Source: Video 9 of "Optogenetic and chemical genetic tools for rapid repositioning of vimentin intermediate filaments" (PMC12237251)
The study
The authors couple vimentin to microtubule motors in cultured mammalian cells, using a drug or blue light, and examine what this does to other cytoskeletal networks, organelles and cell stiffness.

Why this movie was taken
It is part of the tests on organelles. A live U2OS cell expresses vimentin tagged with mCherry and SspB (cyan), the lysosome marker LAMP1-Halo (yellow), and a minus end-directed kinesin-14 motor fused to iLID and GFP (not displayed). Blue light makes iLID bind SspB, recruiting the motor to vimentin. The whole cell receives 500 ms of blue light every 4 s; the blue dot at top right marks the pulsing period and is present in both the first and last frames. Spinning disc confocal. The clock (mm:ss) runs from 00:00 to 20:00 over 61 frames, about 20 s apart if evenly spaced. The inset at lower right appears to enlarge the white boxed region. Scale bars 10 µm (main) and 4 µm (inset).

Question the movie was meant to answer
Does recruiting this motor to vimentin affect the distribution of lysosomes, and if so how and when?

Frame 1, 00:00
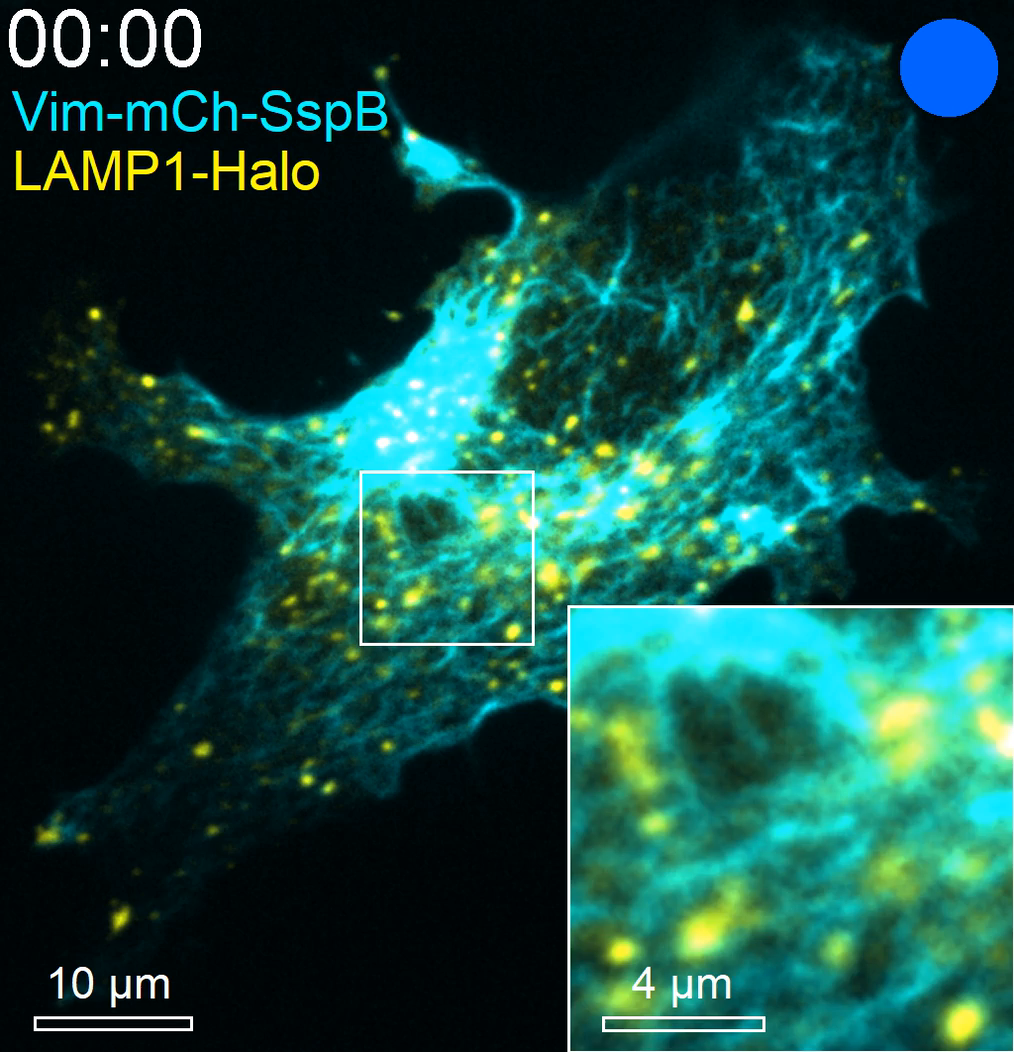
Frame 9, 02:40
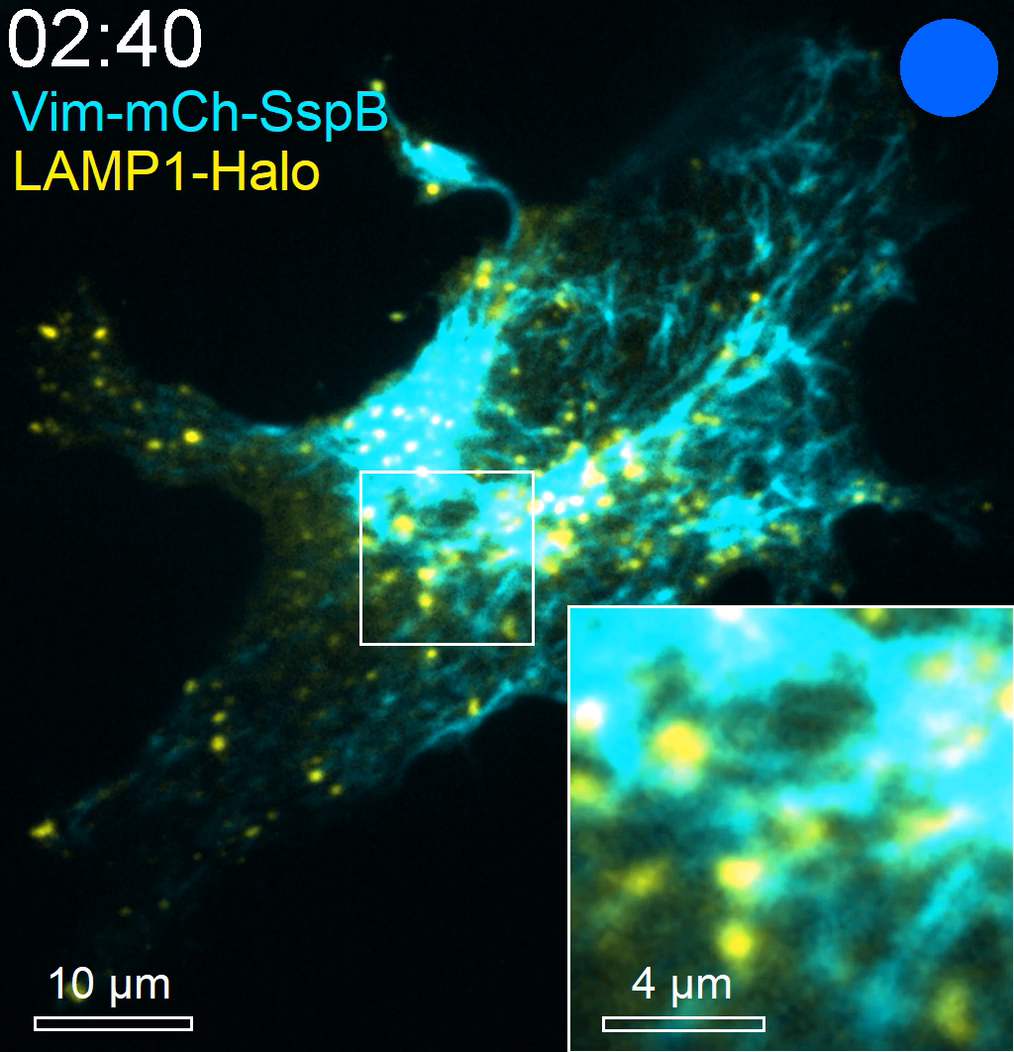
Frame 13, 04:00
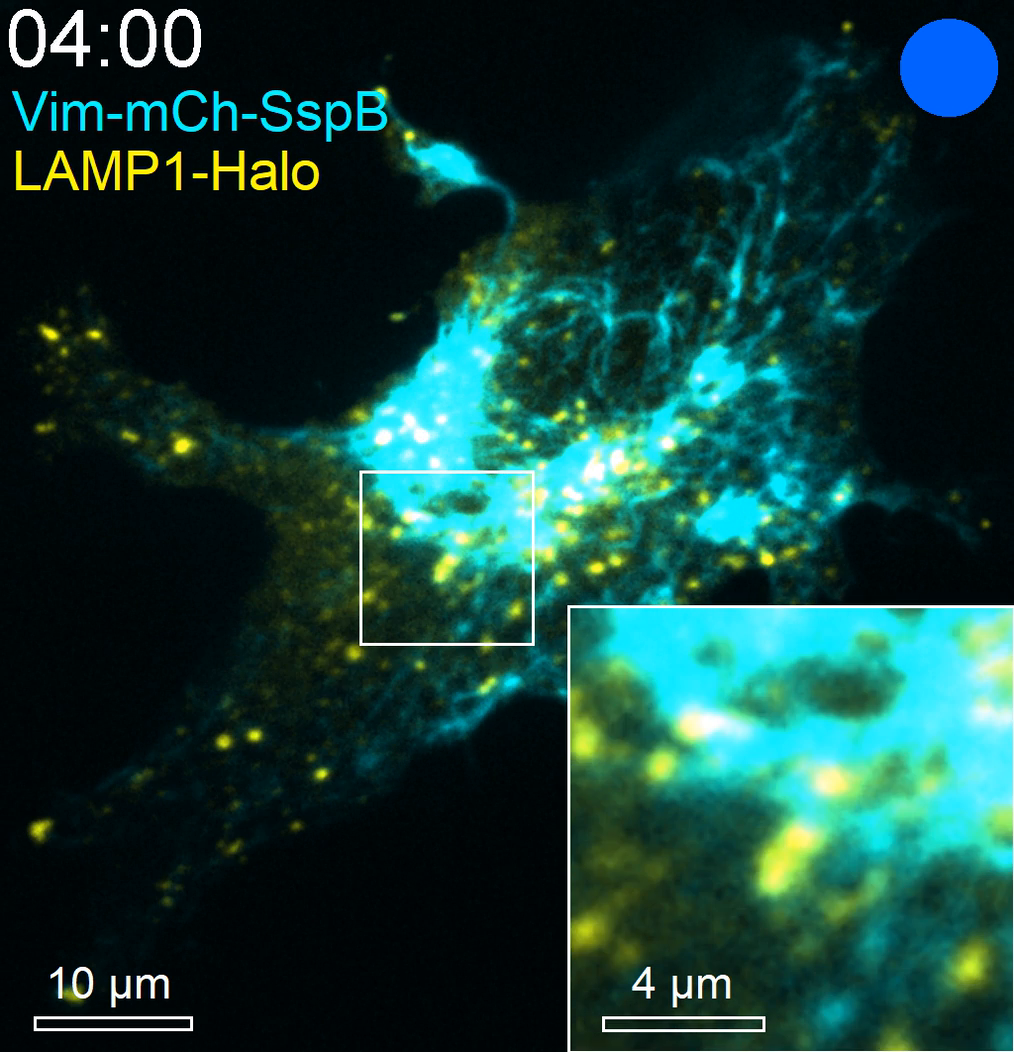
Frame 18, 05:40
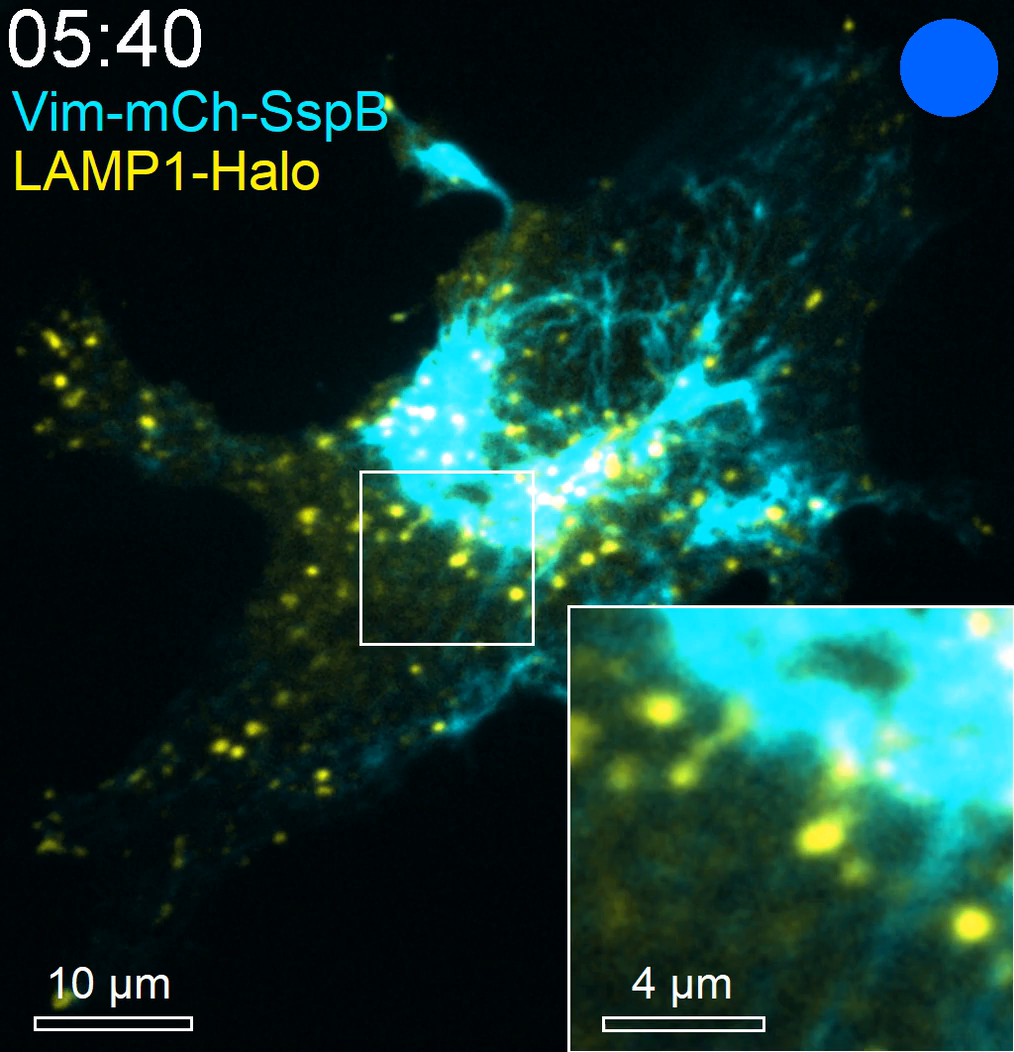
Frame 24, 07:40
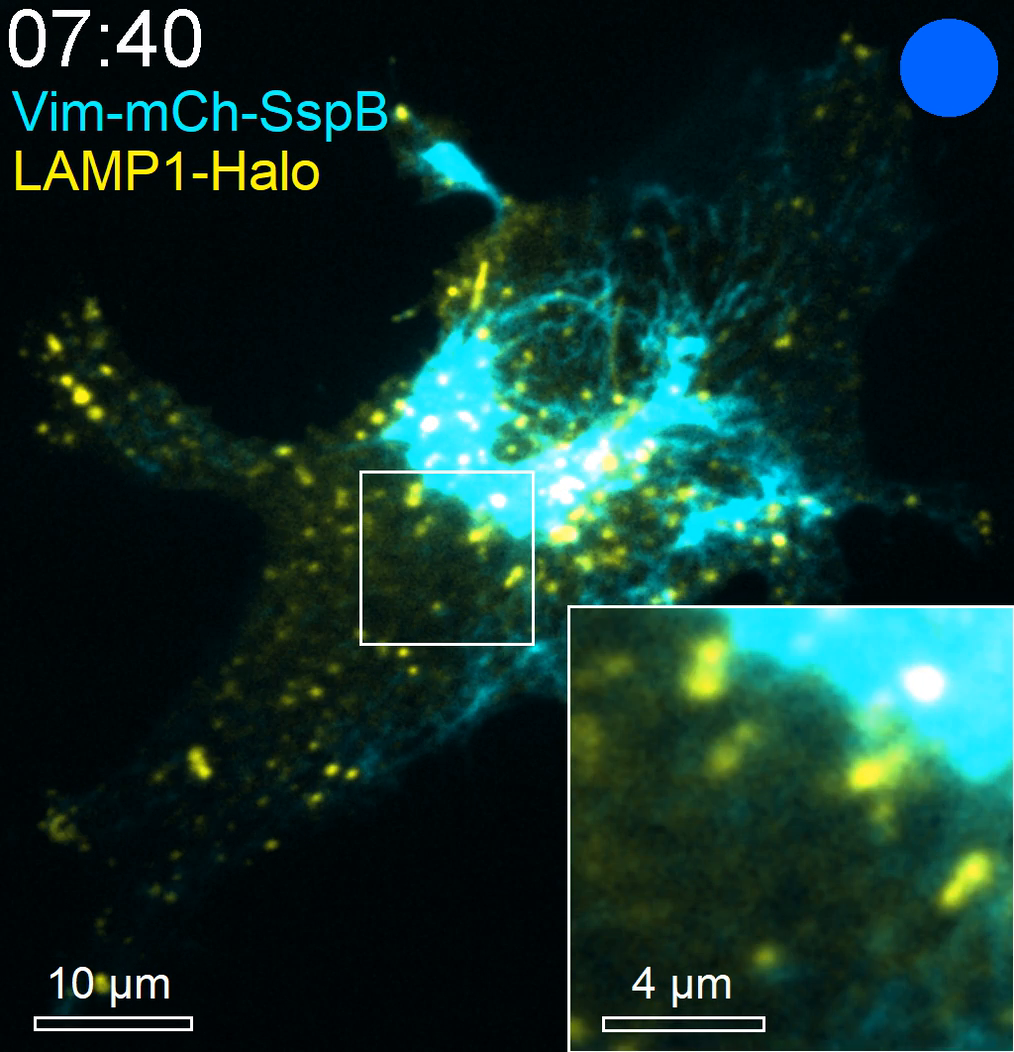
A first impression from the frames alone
Lysosomes draw in slightly, then spread out again while vimentin stays collapsed. Seen: vimentin collapses once and stays compact. Bright LAMP1 signal first becomes more embedded in dense vimentin (to about 08:00). Lysosomes then become more numerous in the vimentin-cleared lower-left cytoplasm and the left protrusion. Established: lysosomes move both ways on microtubules, and perinuclear vimentin can help retain endolysosomes. Inference: two opposing effects may act in sequence. Moving mesh may first sweep or trap lysosomes, and loss of peripheral vimentin may then free the untrapped ones for outward transport. A simple 'lysosomes follow vimentin' or 'lysosomes ignore vimentin' model predicts neither phase order. One cell and no dark control keep the cause open.

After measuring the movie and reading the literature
Collapsing vimentin: edge lysosomes return, central ones stay
When light drags vimentin to the cell centre, lysosomes thin out at the periphery and then repopulate it, as the paper says, but in this one filmed cell the central group does not spread out again and hardly moves within the compacted vimentin.

This is one cell, with no dark or motor-only lysosome control. Anything about cause is inference.

Light recruits a minus end-directed motor to vimentin, and over about ten minutes the network leaves the arms of the cell and packs beside the nucleus. The question is whether lysosomes follow.

The first reader's in-and-out drift is real at the periphery. Lower-left LAMP1 signal drops to about 0.7 and returns to 0.99 by 20 min; bright spots fall from 27 to 13-14 and return to 24, beginning near 4 min rather than 8. The upper right recovers only to about 0.75. Far-edge gain is less secure, because haze and apparent cell area rise there too.

The paper already says this: lysosomes were first pulled, 'quickly dissociated' and returned to the periphery, citing this video and suggesting entrapment. The handed-in finding is therefore ordinary.

What the movie does not show is general spreading. Signal within 4 um of the late lysosome centre rises from 13% to 23% and stays; the 8-16 um ring falls from 44% to 26%; beyond 26 um it rises from 6% to 15%. The core result weakens with other centres, because the lysosome peak moved about 6 um, and the share in the brightest vimentin eases from 0.28 to 0.24, which is partial release. Fig. 9D shows the tighter cluster.

Lysosomes in dense vimentin are also stiller. Late in the movie 84% of isolated spots there are re-found within 0.4 um after a minute, against 40% in cleared cytoplasm, and matching brightness or distance keeps the gap. At the start the values were 42% and 22%; intermediate zones also slowed, 27% to 57%. Dense-zone lysosomes were thus already the least mobile, and bright ones there were at 71% (n=17). How much compaction adds is open.

I favour two fates: lysosomes in the mesh are held, others travel freely and refill the emptied cytoplasm. But towing is unproved, since local velocities correlate weakly, and release was hardly seen: 4 of 173 tracks starting in dense vimentin ended in cleared cytoplasm, though fast exits escape 20 s sampling. The known quiet perinuclear pool and ER contacts explain retention nearly as well. The ER and mitochondria movies cannot decide it. The test needed is fast 3D lysosome tracking in lit, dark and non-binding-motor cells, and in RNF26-null cells.

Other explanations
1) Single transient displacement with full recovery (paper's wording), about 15%. For: lower-left signal returns to 0.99; dense-vimentin share eases to 0.24. Against: core share 0.23 v 0.13 and middle ring depleted.

2) Blue light, motor or time alone changes lysosome transport, about 25% as main cause of late edge gain. For: no dark control, and all zones slow with time. Against: early loss coincides with vimentin clearing. The light search gave no lysosome-positioning test.

3) Focus, thickness or edge spreading, about 30% as a contributor. For: far lower-left haze 0 -> 14 grey levels, apparent footprint 49 -> 81 um2, tip footprint 32 -> 45 um2. Against: spot size roughly steady; near lower-left recovers with flat haze. Does not explain dense-zone immobility.

4) Central immobility is the ordinary quiet perinuclear pool or ER contact, not vimentin, about 35%. For: such a pool is known, vimentin and RNF26 hold endolysosomes, and dense-zone lysosomes were already the least mobile at the start. Against: late distance-matched cleared lysosomes move more (0.51 v 0.86). ER was not imaged here.

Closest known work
Nearest, opened: PMC12237251 (source). Same movie, in-then-out sequence and entrapment idea. Left as new: the central pool in this cell does not spread back, and its lysosomes are less mobile than matched ones outside vimentin.
PMC10505911 (opened, passages): vimentin and RNF26 anchor perinuclear endolysosomes in U2OS; vimentin knockout disperses LAMP1. Same retention, chronic loss rather than acute collapse.
PMC4930482 (opened, passages): a relatively immobile perinuclear vesicle cloud and a mobile periphery, set by RNF26. Same two pools; no acute vimentin compaction in the passages read.
PMC6353089 (opened, passages): Withaferin A aggregates vimentin and lysosomes cluster beside the nucleus over 6 h. Same clustering, slower and by a drug.
PMC7650580 and PMC12864862 (abstract openings only): vimentin arrests caveolin-1 vesicles; perinuclear lysosomes are less mobile.

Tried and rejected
Centre choice: late and vimentin-centred rings show lasting core gain; the early centre does not, and the intermediate one partly reverses. Saturation: clipping changes nothing important. Drift: excluded. Pixel autocorrelation: contrast-dependent, replaced by spot re-finding with displaced null. PIV towing test: means agree, local correlation too weak. Exit test by tracking: 4 of 173, limited by 20 s steps. Frames 5-14 re-finding (0.20) reflects mesh motion, so frames 1-7 are the baseline, with only 4 start frames.

